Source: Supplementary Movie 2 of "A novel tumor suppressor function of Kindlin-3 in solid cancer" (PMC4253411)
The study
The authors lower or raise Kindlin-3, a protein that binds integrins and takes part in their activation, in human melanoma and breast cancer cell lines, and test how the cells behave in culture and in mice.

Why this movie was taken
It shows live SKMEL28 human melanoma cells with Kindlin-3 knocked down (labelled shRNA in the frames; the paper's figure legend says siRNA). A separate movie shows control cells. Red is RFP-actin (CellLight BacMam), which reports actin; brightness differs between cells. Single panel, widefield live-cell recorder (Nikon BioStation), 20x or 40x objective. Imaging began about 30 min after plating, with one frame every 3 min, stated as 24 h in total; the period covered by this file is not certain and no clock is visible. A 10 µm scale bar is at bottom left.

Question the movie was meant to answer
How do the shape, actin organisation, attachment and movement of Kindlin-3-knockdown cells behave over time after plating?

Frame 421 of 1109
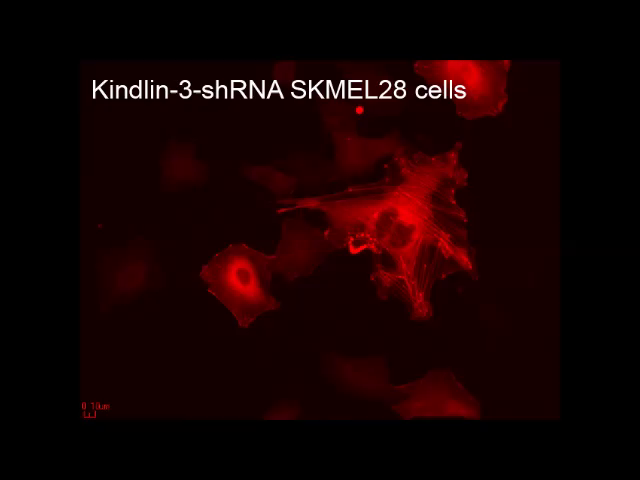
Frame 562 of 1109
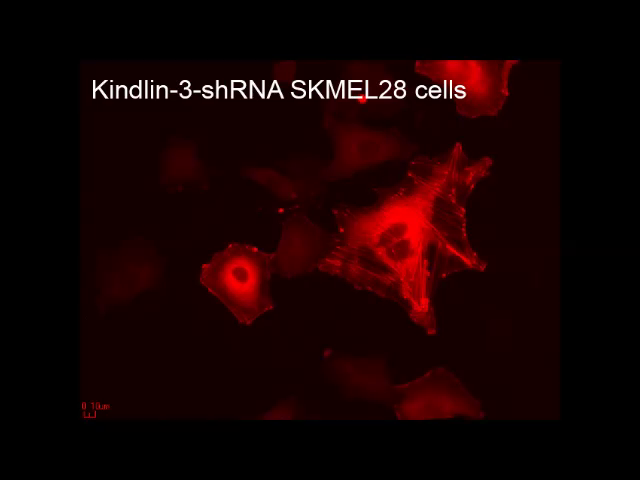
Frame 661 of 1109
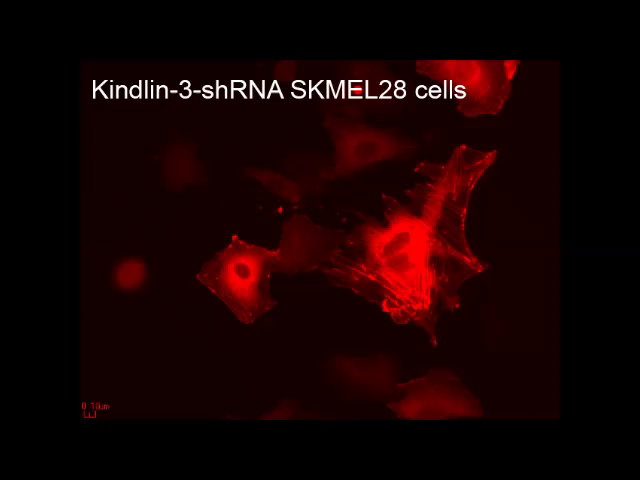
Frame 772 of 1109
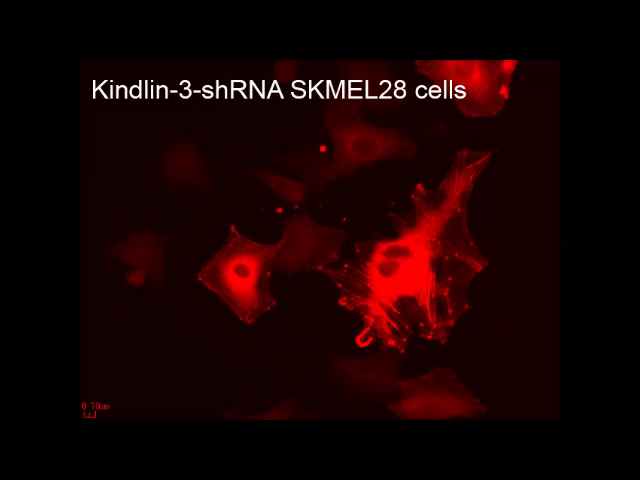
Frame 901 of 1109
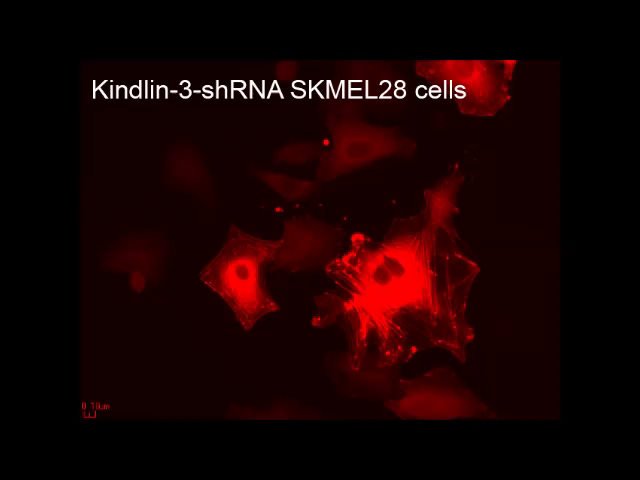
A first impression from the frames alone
The nuclear pair makes about a half turn in one direction. The notes mention rotation only piecemeal. In the sampled frames, the elongated nucleus lies left of the lobed one at 283-347, upper left at 421-472, directly above at 562-661, upper right at 772-850, and to the right at 944-1102. If identity is followed by continuity, the pair turns clockwise by roughly 170-180 degrees with no clear reversal, and slowly relative to the sampling. Nuclear rotation is known, driven by dynein, microtubules or actin flow. A sustained one-way half turn of two nuclei as one unit, during loss and rebuilding of anchors, suggests a persistent torque from asymmetric actomyosin flow, or passive reorientation as the tension axis moves. That cause is inference. The notes say nothing about handedness.

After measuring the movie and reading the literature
Two nuclei half-turn as the cell changes direction
In one melanoma cell with reduced Kindlin-3, the two nuclei slowly swing through nearly half a turn in one direction over about eleven hours, while the bulk of the cell around them also shifts from above the nuclei to below them.

A large SKMEL28 cell with Kindlin-3 knocked down carries two nuclei, seen as dark areas in the actin signal. The first reader reported that the pair makes about a half turn one way. In this cell, 1 of 1 binucleate knockdown cells followed, that is largely right. Both nuclei can be followed through all 111 distinct images without a swap. Their joining line turns clockwise on screen by about 170 degrees over the movie, but only about 139 degrees in the stated window. Backward movement is at most 8 degrees on the cleaned trace, or 12-14 degrees between hand-marked points. A stationary neighbour rules out image rotation or drift. With Figure 4B's 11 hours as the clock, the rate is about 16 degrees per hour (inference).

What turns them is not tested: no motor was labelled or blocked. What can be seen is that the bulk of the cell shifts around the nuclei, from above to below, by a similar total. Brightness rings and a yes/no cell mask both show it. The kept reading is that nuclei and inner cytoplasm reorient together as the migrating cell changes direction. Several measurements weaken this. The path of the nuclei turns by only about 100-140 degrees, not a full reversal. Rates of turning correlate modestly, 0.24-0.44, and one of three rings is not above a shifted-trace null (p about 0.12). Nuclei seem to follow by about 30 minutes, but that lag was chosen after looking. Optic flow fades outward, so the cell edge does not turn rigidly, though it underestimates the nuclear turn. One-way torque or chance wandering remain possible.

In the control actin movie a three-nucleus cell spreads in place and its nuclei hold within about 15 degrees. A control binucleate cell only tilts. These two cells fit a link with migration but cannot test Kindlin-3. Handedness cannot be claimed from one cell with an unknown viewing side.

The source paper shows this cell in Figure 4B and discusses movement, filopodia and stress fibres, with no nuclear rotation in the passages, panel or supplements examined. Nuclear turning itself is known: fibroblast nuclei align with polarity (PMC5974301), and isolated Caco-2 nuclei spin clockwise at about 50 degrees per hour (PMC12387757). What is left as new is a nuclear pair making this turn in a migrating cell, a modest single case. Tracking many binucleate cells that turn left and right would separate polarity from handedness.

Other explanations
1. Active chiral torque from actomyosin or dynein (about 0.2). For: one direction with little reversal; rotation decays outward; co-flow of nuclei and cytoplasm would look the same. Against: uneven rate, and the cell migrates, unlike the round Caco-2 cells in which steady spin was measured. Not excluded.
2. Slow chance wandering that ran one way (about 0.18). For: 1 cell; modest coupling, one of three rings not above the null; another cell's nucleus turns and later looks as at the start. Against: 178 deg clockwise steps versus 15 deg counter.
3. Identity swap, overlapping cells, image rotation (about 0.02). Against: continuous tracking and a stationary neighbour.
4. Effect of Kindlin-3 loss: not testable here; one knockdown and two control multinucleate cells, which also differ in whether they migrate.

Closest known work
PMC12387757 (opened), the nearest for one-way rotation: nuclei of isolated Caco-2 cells turn clockwise viewed from above, with circulating cytoplasm, about 50 deg/h, actomyosin-driven; migrating cells excluded. Same: one-way turn together with cytoplasm. Differs: round stationary cells, many cells, about three times faster, no nuclear pair described in the passages read. It cites zebrafish melanophore rotation (Yamanaka and Kondo 2015, not opened).
PMC5974301 (opened), the nearest for the kept reading: fibroblast nuclei make a restricted turn to align with the future migration axis as polarity forms; dynein-driven rotation cited. Same: nucleus reorients with polarity. Differs: long axis of one nucleus, not a pair turning about 170 deg while the cell changes direction.
PMC3972233 (opened): one glioma movie notes no nuclear rotation during oscillation.
PMC2819424, Levy and Holzbaur 2008 (dynein drives nuclear rotation in motile fibroblasts): could not be opened, known by title only.
Left as new: the nuclear pair and its size of turn in one migrating cell. A search for binucleate rotation found no match, but coverage is limited.

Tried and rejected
An unsupervised tracker lost both nuclei early and was discarded; hand positions plus seeded segmentation replaced it, with hand values at 8 failed images. Cell-outline long axis was unstable and unusable. Optic flow underestimates the turn (65 versus about 170 deg) and serves only for its outward decay. My first wording, that the cell goes from facing up to facing down, was narrowed: its path turns only about 100-140 deg. A guessed PMC id opened an unrelated paper.

